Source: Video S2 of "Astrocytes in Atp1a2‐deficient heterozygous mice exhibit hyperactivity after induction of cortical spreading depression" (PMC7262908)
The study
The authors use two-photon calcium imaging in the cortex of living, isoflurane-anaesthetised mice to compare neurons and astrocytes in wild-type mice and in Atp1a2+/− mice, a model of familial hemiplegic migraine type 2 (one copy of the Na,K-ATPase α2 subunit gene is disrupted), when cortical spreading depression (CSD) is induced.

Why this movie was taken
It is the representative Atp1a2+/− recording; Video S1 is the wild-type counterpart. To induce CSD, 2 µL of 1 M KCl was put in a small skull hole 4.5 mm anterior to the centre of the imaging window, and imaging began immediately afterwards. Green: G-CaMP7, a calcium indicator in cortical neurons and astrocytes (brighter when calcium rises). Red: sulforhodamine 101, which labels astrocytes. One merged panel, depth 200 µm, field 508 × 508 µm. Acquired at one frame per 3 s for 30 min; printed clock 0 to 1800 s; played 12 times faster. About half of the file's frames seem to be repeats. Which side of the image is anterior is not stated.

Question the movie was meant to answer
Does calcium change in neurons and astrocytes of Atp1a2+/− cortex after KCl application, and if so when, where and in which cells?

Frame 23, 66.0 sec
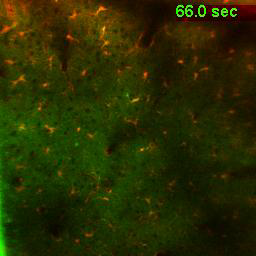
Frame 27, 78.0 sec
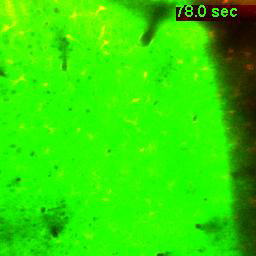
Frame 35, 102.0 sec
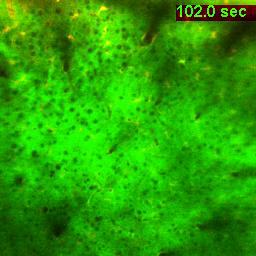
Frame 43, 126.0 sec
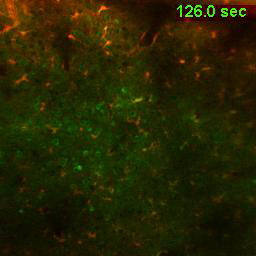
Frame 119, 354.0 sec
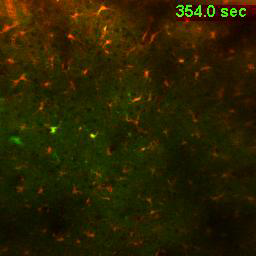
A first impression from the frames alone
The same 342 s gap is followed by a slower wave in this mutant than in wild type. Frames: speeds fall 2.3, 1.7, 1.4 mm/min across gaps of 444 and 342 s, and calcium loads fall about 42, 33, 25 s. My notes record gaps of 342 and 252 s for wild type, with nearly the same successive speeds. A 342 s gap was therefore followed by about 1.7 mm/min in wild type but about 1.4 here, and the mutant needed about 90-100 s more rest for the same speed. Inference: either recovery of propagation is slower with one Atp1a2 copy, which comparing speeds by wave number would hide, or slowing depends on how many waves came before, not on rest time. Both readings are useful and they make different predictions. The mismatch is confounded because the gaps were set by the KCl source, wave number also differs, and there is one animal of each genotype.

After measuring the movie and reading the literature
Slower mutant wave does not show slower recovery
In one mutant recording a wave that came about 347 s after the last one was slower than the one wild-type wave with the same rest, but that compares a third wave with a second wave in one mouse each, and the paper's other mice give no sign that mutants need longer rest.

The test that would settle this, speed against recovery interval in several mice of each genotype, cannot be run: there is one movie per genotype and the paper does not give intervals for the other mice. What follows is weaker evidence.

When potassium is placed on the cortex, waves of spreading depression can recur, each meeting partly recovered tissue. The first reader noticed that a wave after a gap of about 342 s was slower in the Atp1a2+/- movie than in wild type.

That is seen, in 1 pair of waves. Same-pixel gaps are 444 and 347 s in the mutant and 347 and 251 s in wild type. Front speeds are about 39, 28 and 23 um/s in the mutant and 41, 28.5 and 21.5 in wild type. After 347 s wild type ran at 28-29.7 and the mutant at 21-24 um/s, more than the measurement spread. Dividing by each animal's first wave leaves the mismatch (0.60 vs 0.71). Loads shorten from wave to wave in both movies (2 of 2).

The genetic reading is not supported. The pair sets a third wave against a second. Matched by wave number, the movies are alike. In the paper's plot, 4 of 5 mutant second waves are faster than all 4 wild-type ones; third waves overlap (2 mutants, 3 wild type). This movie's animal fits the slowest or near-slowest mutant dots (inference). Mutants also tend to start faster, however, and relative to the first wave the group medians are about equal (0.67 and 0.70). So the group data show no extra slowing by wave number, but do not measure recovery time.

One of 6 mutants had five waves, its fourth and fifth at about 33 and 34 um/s, above every wild-type second wave. If the unlabelled trace in Fig. S3A is that animal's time course, the fourth came after the shortest gap, about 215-235 s. This speaks against both a longer rest requirement and strict slowing by wave count, but it is one mouse and the timing is inferred.

Ordinary run-down plus animal differences is the best explanation; the cause is untested. Slower travel in relatively refractory tissue is modelled and said to match experiments. Shorter second loads are reported in G-CaMP7 mice, though there second waves were not always slower. In patients, interval and velocity correlate weakly event by event. FHM2 mice otherwise show faster CSD.

The paper plots this movie's intervals and speeds by wave number, but not one against the other. Slower relative recovery in mutants is not excluded; nothing beyond one pair of waves points to it.

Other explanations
1. Slower recovery of propagation with one Atp1a2 copy (about 7%). For: 1 matched-gap pair, also after normalising to W1 (0.60 vs 0.71). Against: 4 of 5 mutant W2 exceed all WT W2; group W2/W1 about equal; 1 five-wave mutant had W4 at 33 um/s, after about 215-235 s if Fig. S3A is read correctly. Intervals of the other mutants are unknown.

2. Slowing set strictly by wave number, not rest (about 8%). For: both movies and the medians fall from W1 to W3. Against: W4 and W5 of the five-wave mutant exceed both mutant W3 values (1 mouse).

3. Rest time alone sets speed, same rule in both genotypes (about 5%). For: in both movies the shorter gap is followed by the slower wave. Against: the 347 s mismatch; the 33 um/s W4 after the shortest gap (inferred).

4. Measurement artefact: tilted fronts, saturation, vessel shadow or repeats (about 3%). Against: perpendicular speeds hold across thresholds; decoded frames are not repeats and step 6 s. For: one frame pair for W1, one failed WT W3 pair.

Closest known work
Nearest: PMC7262908 (source, opened). Same mice; speeds by wave number already show W1-W3 run-down. Left as new: only the matched-gap comparison, 1 pair, which does not support a genotype effect.

PMC8047013 (opened, passages): KCl CSD in G-CaMP7 mice, gap about 281 s. Load shortens from about 49 to 35 s in IP3R2+/- and from 51 to 37 s in IP3R2-/-, as here. Against a universal slowing: second-wave speed was 4.4 vs 4.4 mm/min untreated and 5.5 vs 4.2 in IP3R2+/-, lower only in IP3R2-/- (3.1 vs 4.5) and after adrenergic block (2.9 vs 3.9). No Atp1a2 mutant.

PMC3882242 (opened, passages): model in which CSD is slower in relatively refractory tissue, stated to agree with experiments; no genotype.

PMC7393358 (opened, passages): repeated KCl or optogenetic CSD; amplitudes changed below about 300 s; studies angle, not speed recovery.

PMC5602748 (opened, passages): in patients, velocity and interval to the previous SD correlate weakly per event, strongly by patient medians.

PMC3121757, PMC4967947, PMC6240030 (opened, passages): faster CSD in FHM2 knock-in mice or slices; the last measured first CSDs only. None of the passages read tests speed against recovery time in an FHM2 mutant.

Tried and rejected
Absolute-threshold contours in WT at high thresholds fail in the vessel shadow; replaced by local-maximum normalisation and smooth front fits. Normalising to W1 was tried to see whether the mismatch was only a baseline difference: it was not (0.60 vs 0.71), which goes against my reading. Longer mutant loads (41 vs 30 s at W1) not pursued: display scaling differs, 1 mouse each. Searches found no test of speed against interval in FHM2 mice.

